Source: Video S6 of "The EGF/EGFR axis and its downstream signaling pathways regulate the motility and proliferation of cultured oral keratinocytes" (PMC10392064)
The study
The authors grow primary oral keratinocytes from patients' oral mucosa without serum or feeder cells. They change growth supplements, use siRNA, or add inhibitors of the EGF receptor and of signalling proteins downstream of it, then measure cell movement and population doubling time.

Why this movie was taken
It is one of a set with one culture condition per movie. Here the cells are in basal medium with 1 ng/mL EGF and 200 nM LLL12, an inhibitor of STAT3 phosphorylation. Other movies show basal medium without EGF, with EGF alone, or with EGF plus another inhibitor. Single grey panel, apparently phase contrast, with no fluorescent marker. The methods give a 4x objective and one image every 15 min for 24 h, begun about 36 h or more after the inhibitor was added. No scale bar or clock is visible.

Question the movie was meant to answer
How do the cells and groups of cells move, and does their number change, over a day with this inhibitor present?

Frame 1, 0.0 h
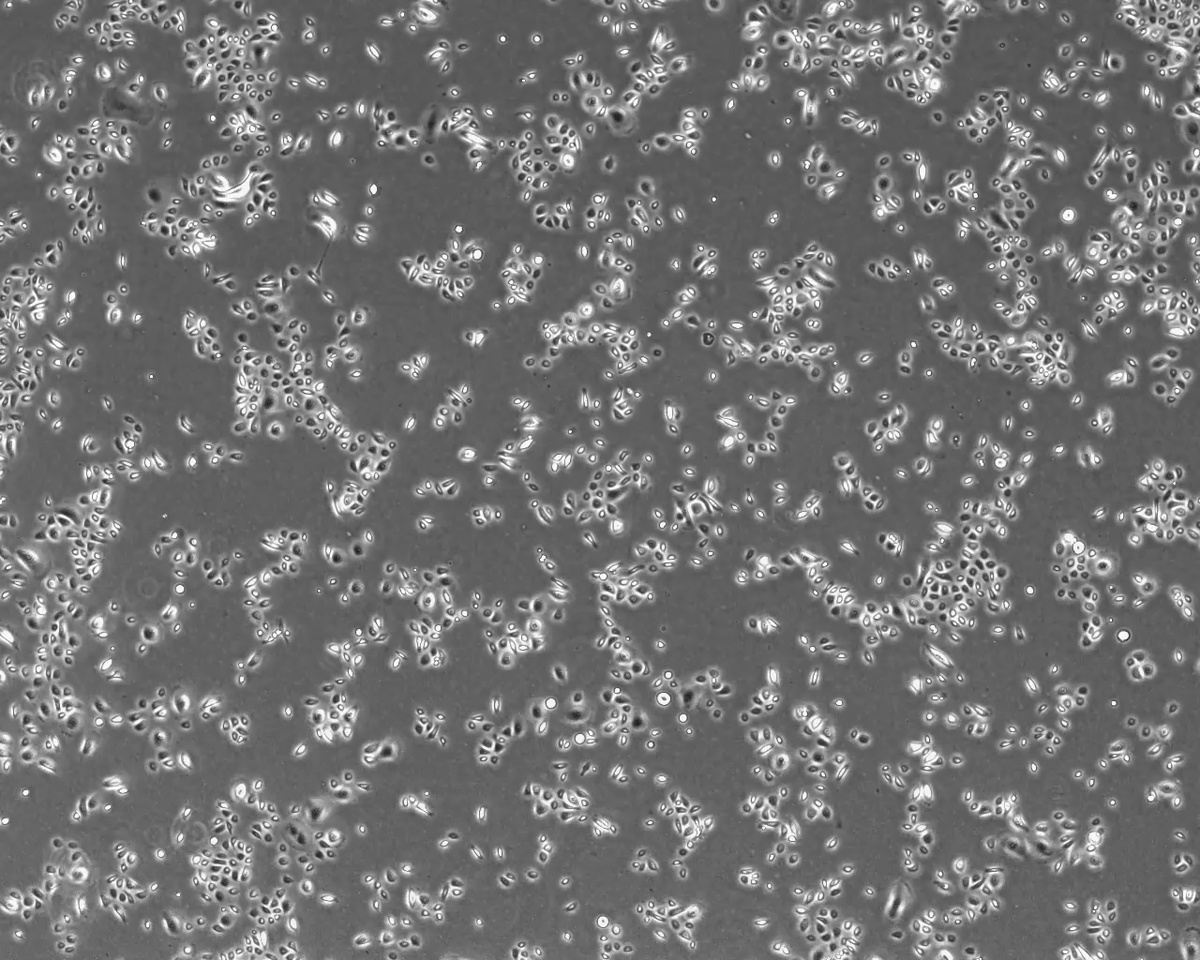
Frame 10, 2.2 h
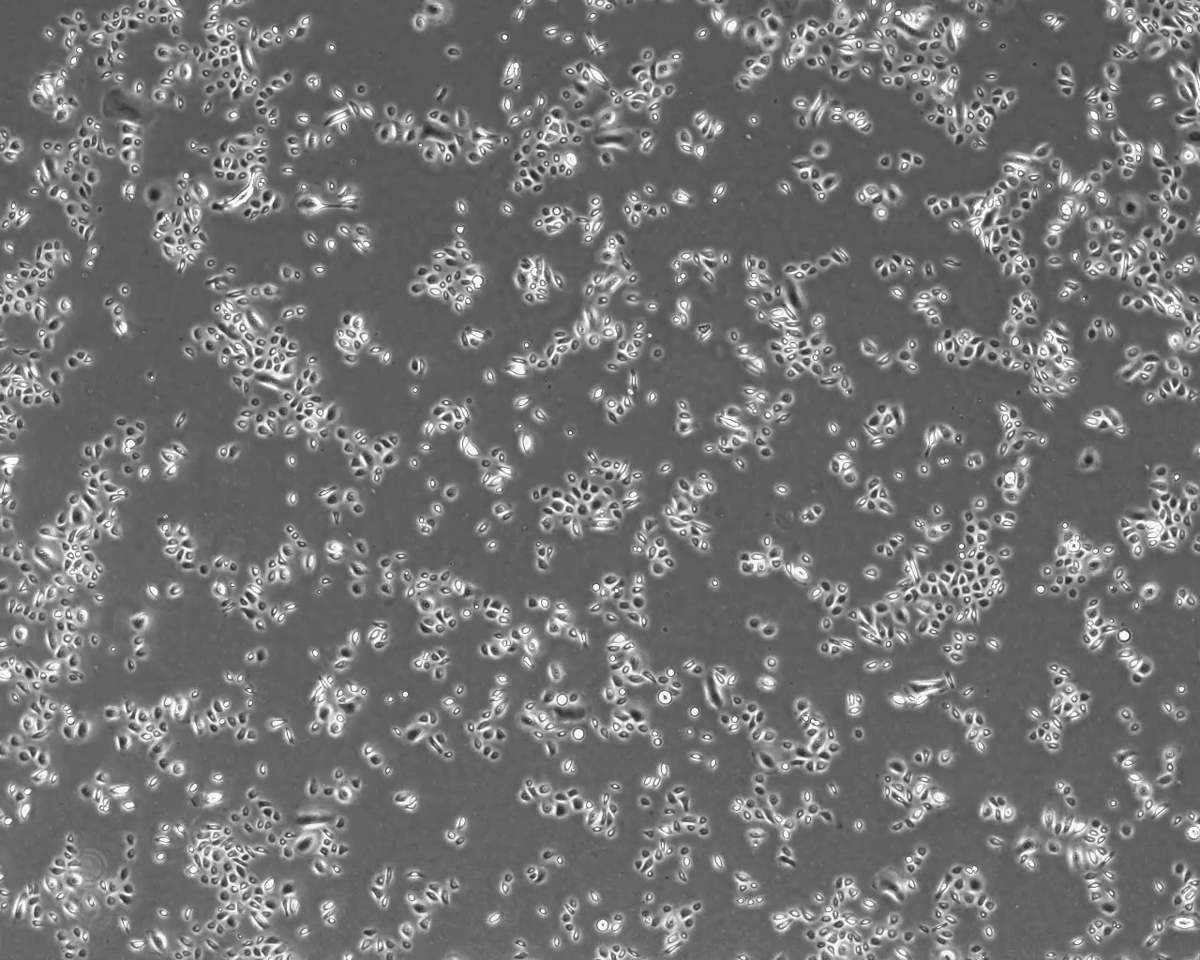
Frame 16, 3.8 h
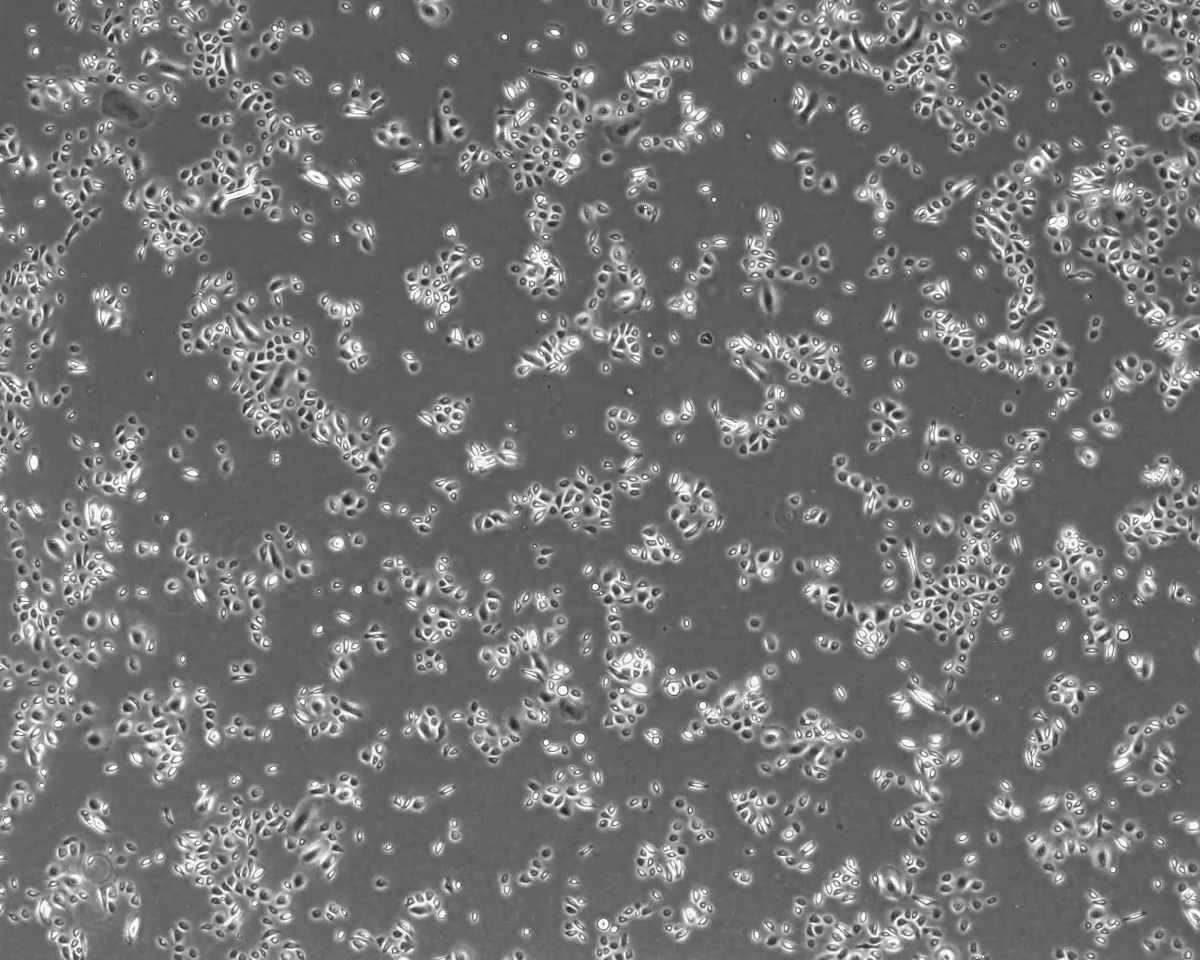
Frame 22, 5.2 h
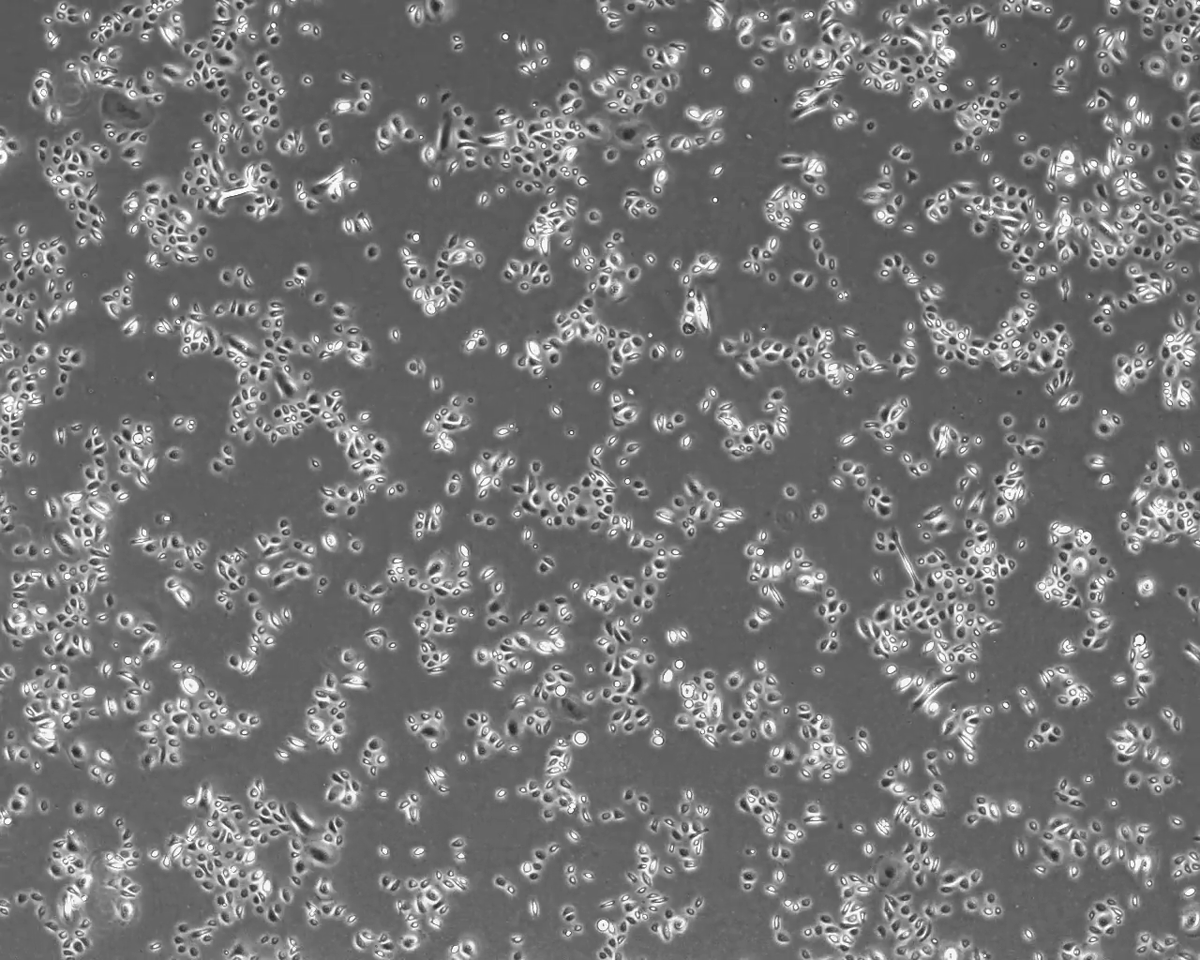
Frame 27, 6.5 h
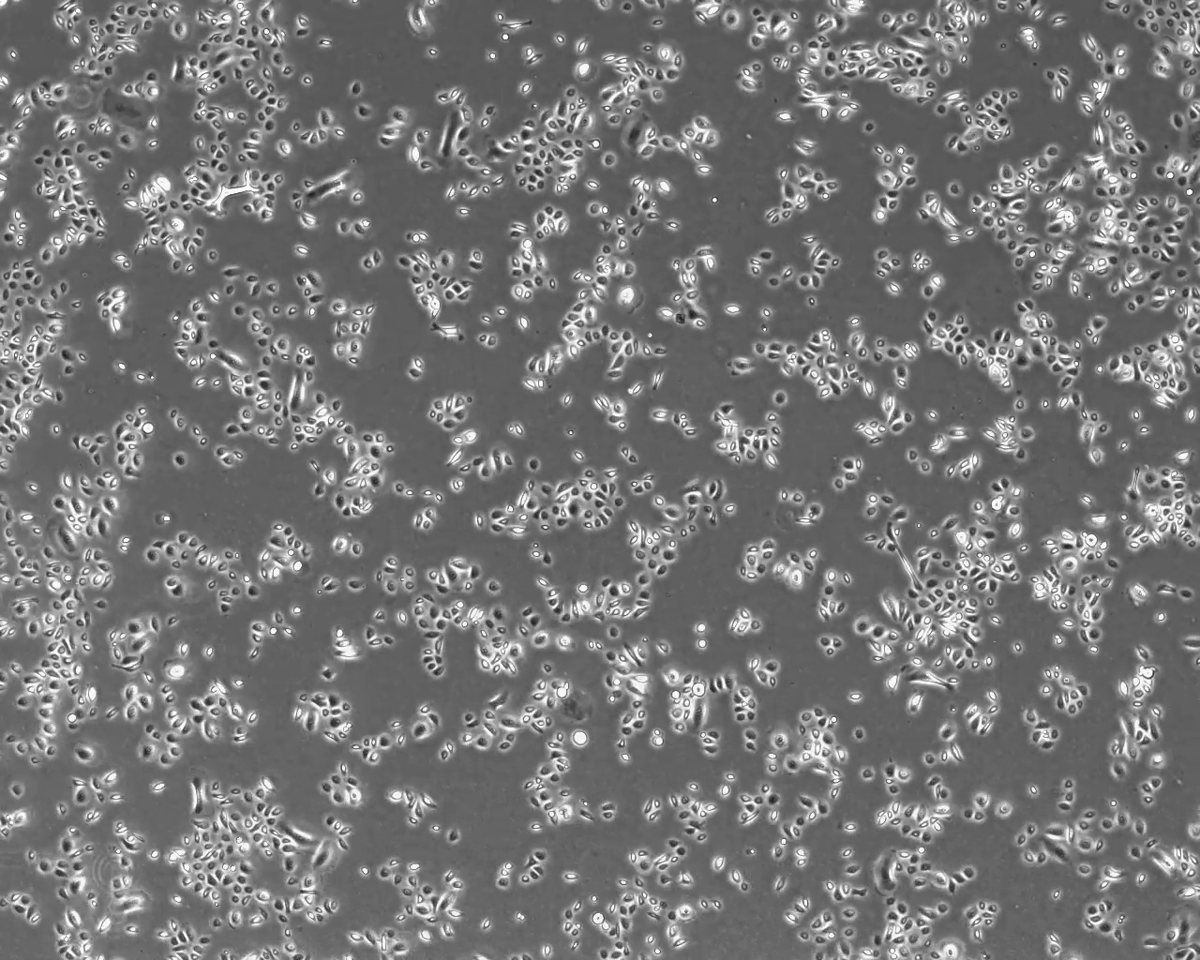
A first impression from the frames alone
Islands and bare patches keep their places although their links keep turning over. In the close-up series a curved band beside a bare patch stays in nearly the same place from the early hours to 24 h, while strings, arms and neighbours around it change within half an hour. Cells that move several cell lengths in two hours without shared direction would be expected to blur such a map over a day. Inference: cells may follow or return to matrix they have laid down, such as laminin-332, or avoid untouched substrate, so the dish would carry a spatial memory. Cohesion or local birth of daughters could also preserve the layout.

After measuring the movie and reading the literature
Cell islands hold position while their cells shuffle
In six of six movies of cultured mouth-lining cells, crowded areas and bare gaps stay in roughly the same places for a day more than chance allows, although lone cells move fast enough to scramble the map; the cause was not tested.

What the cause needs comes first: long residence tracks of island cells failed because chance linking is high, and matrix staining or reseeding cannot be done on a movie. Only the persistence is shown.

Oral keratinocytes here look like a crowd in constant motion: strings form and break within half an hour and single cells cross open ground. Yet the layout endures. Most of the agreement that will be lost between two times goes within two hours; the rest decays slowly and is still 0.30 after 24 h, where a displaced frame gives zero. Drift is negligible. The named island is at least 92% occupied in 8 of 8 windows and the main bare patch is under-occupied in 8 of 8. The arc and a second patch did not stand out; the arc breaks and re-forms.

Simulated cells with the speed and persistence of lone cells lose the map within an hour or so. Adhesion among identical cells does not rescue it. Two additions do: about 30% slow residents with adhesion, or a reluctance to enter unused ground. Neither fits everything: the slow-cell model ends too sparse, the memory model leaves too much ground unvisited.

A return test found ground used hours ago re-entered more readily, by 6-8 percentage points, than ground at equal distance and density; no-memory simulations gave 1-2. But the nearly immobile PP2 culture scores highest, 16 points, so resident cells changing outline also produce this signal. It cannot be taken as memory. The strict idea that cells shun untouched substrate fails, since 99.8% of the field is visited in a day.

Two of two compact islands viewed hold their place for 24 h while reshaping, and one folds into a ring over two hours with mostly the same members, by eye. My best reading, about 55%, is cohesive islands with slow residents. Matrix memory and uneven plastic remain open.

The persistence appears in all five other movies opened, so it is not tied to STAT3 inhibition. The U0126 movie keeps the map about 40% less well than EGF alone, but it is one movie, the paper reports slightly faster cells, and growth is lower; a lead only.

The source paper plots speed and doubling time (Fig. S1) and growth patterns with E-cadherin (Fig. 6); I found no mention of positional persistence in the parts read, and did not open Fig. S2. Footprint-guided migration and laminin-332 trails are published, so this is at most a new case of a known kind.

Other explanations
1. Graded preference for used ground, such as deposited matrix (about 15%, perhaps with cohesion). For: pixels empty for 1.5 h but used 1.5-6 h ago were re-entered within 2 h more often than others matched on distance and density: excess 0.065 [0.041, 0.088], 0.076 [0.058, 0.097] on stamped cells; 3 of 3 no-memory simulations gave 0.014-0.018, intervals including zero. A memory simulation (adhesion 3, reversal 0.9) fits the curve about as well as slow cells do (0.44 at 1 h, 0.22 at 24 h; coverage 0.50).
Against: the near-immobile PP2 movie gives the LARGEST excess (0.155; 0.218 at 0-5 px), so the test also responds to resident cells changing outline, which the simulations lack; this undercuts the return bias as evidence of memory. At 15-25 px the excess is null (0.030 [-0.047, 0.103]). At 10-25 px on stamped cells it is 0.055 [0.006, 0.098], not different from the slow-cell simulation (0.040 [0.007, 0.073]). 2 of 2 memory simulations tested gave far too much (0.28, 0.33). Hard refusal is excluded by 99.8% visited.
2. Fixed unevenness of plastic or plating (about 15%): predicts the same map and return bias; not separable here.
3. The same slow cells throughout, without exchange (about 10%). Same-place texture is 6.2% of 1,000 sampled cells at 1 h (chance 1%), but near-immobile PP2 scores only 23%, so the test is insensitive. Masking static-texture areas lowers the 8 h correlation from 0.38 to 0.17, but masks 84% of the field.
4. Drift, repeats, debris: rejected as main cause.
5. Free wandering with division: rejected.

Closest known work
Nearest: PMC8257581 (passages opened), 'Cell migration guided by long-lived spatial memory': MDCK and Caco2 cells leave long-lived footprints, including fibronectin and laminin, that attract later motion in 1D and 2D. Same: memory of visited ground in epithelial cells. Differs: isolated cells, with conditioned-substrate proof that is missing here. Left as new: only a measured day-long persistence of layout in a crowded oral keratinocyte culture, cause unknown.
PMC3341393 (passages opened): migrating normal human keratinocytes deposit laminin-332 on their trails; the polymerised matrix strengthens adhesion and suppresses migration. No layout over time.
PMC8128884 (passages opened): the same group's optical-flow motion index; speed, not position.
PMC6904747 (abstract only): collective motion in keratinocyte colonies.
PMC11601706 (abstract only): ERK hyperactivation impairs keratinocyte adhesion, which would suggest more, not less, cohesion under a MEK inhibitor.

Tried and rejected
The first return-bias script failed on a missing library, redone in a check. The first tracking run returned nothing, redone in checks. Tracking inside islands was dropped for chance linking. The static-texture test was too insensitive, judged on PP2. The return-bias test is not a clean memory test, since PP2 scores highest. Free wandering and adhesion among identical cells (five strengths) failed to give a fast drop then a plateau. Reversal 0.9 mimics the curve but leaves 13-22% of ground unvisited, against about 0% in reality; reversal 0.5 with adhesion 3 leaves 2% but falls to 0.06 at 24 h. The curve alone cannot separate memory from slow residents.

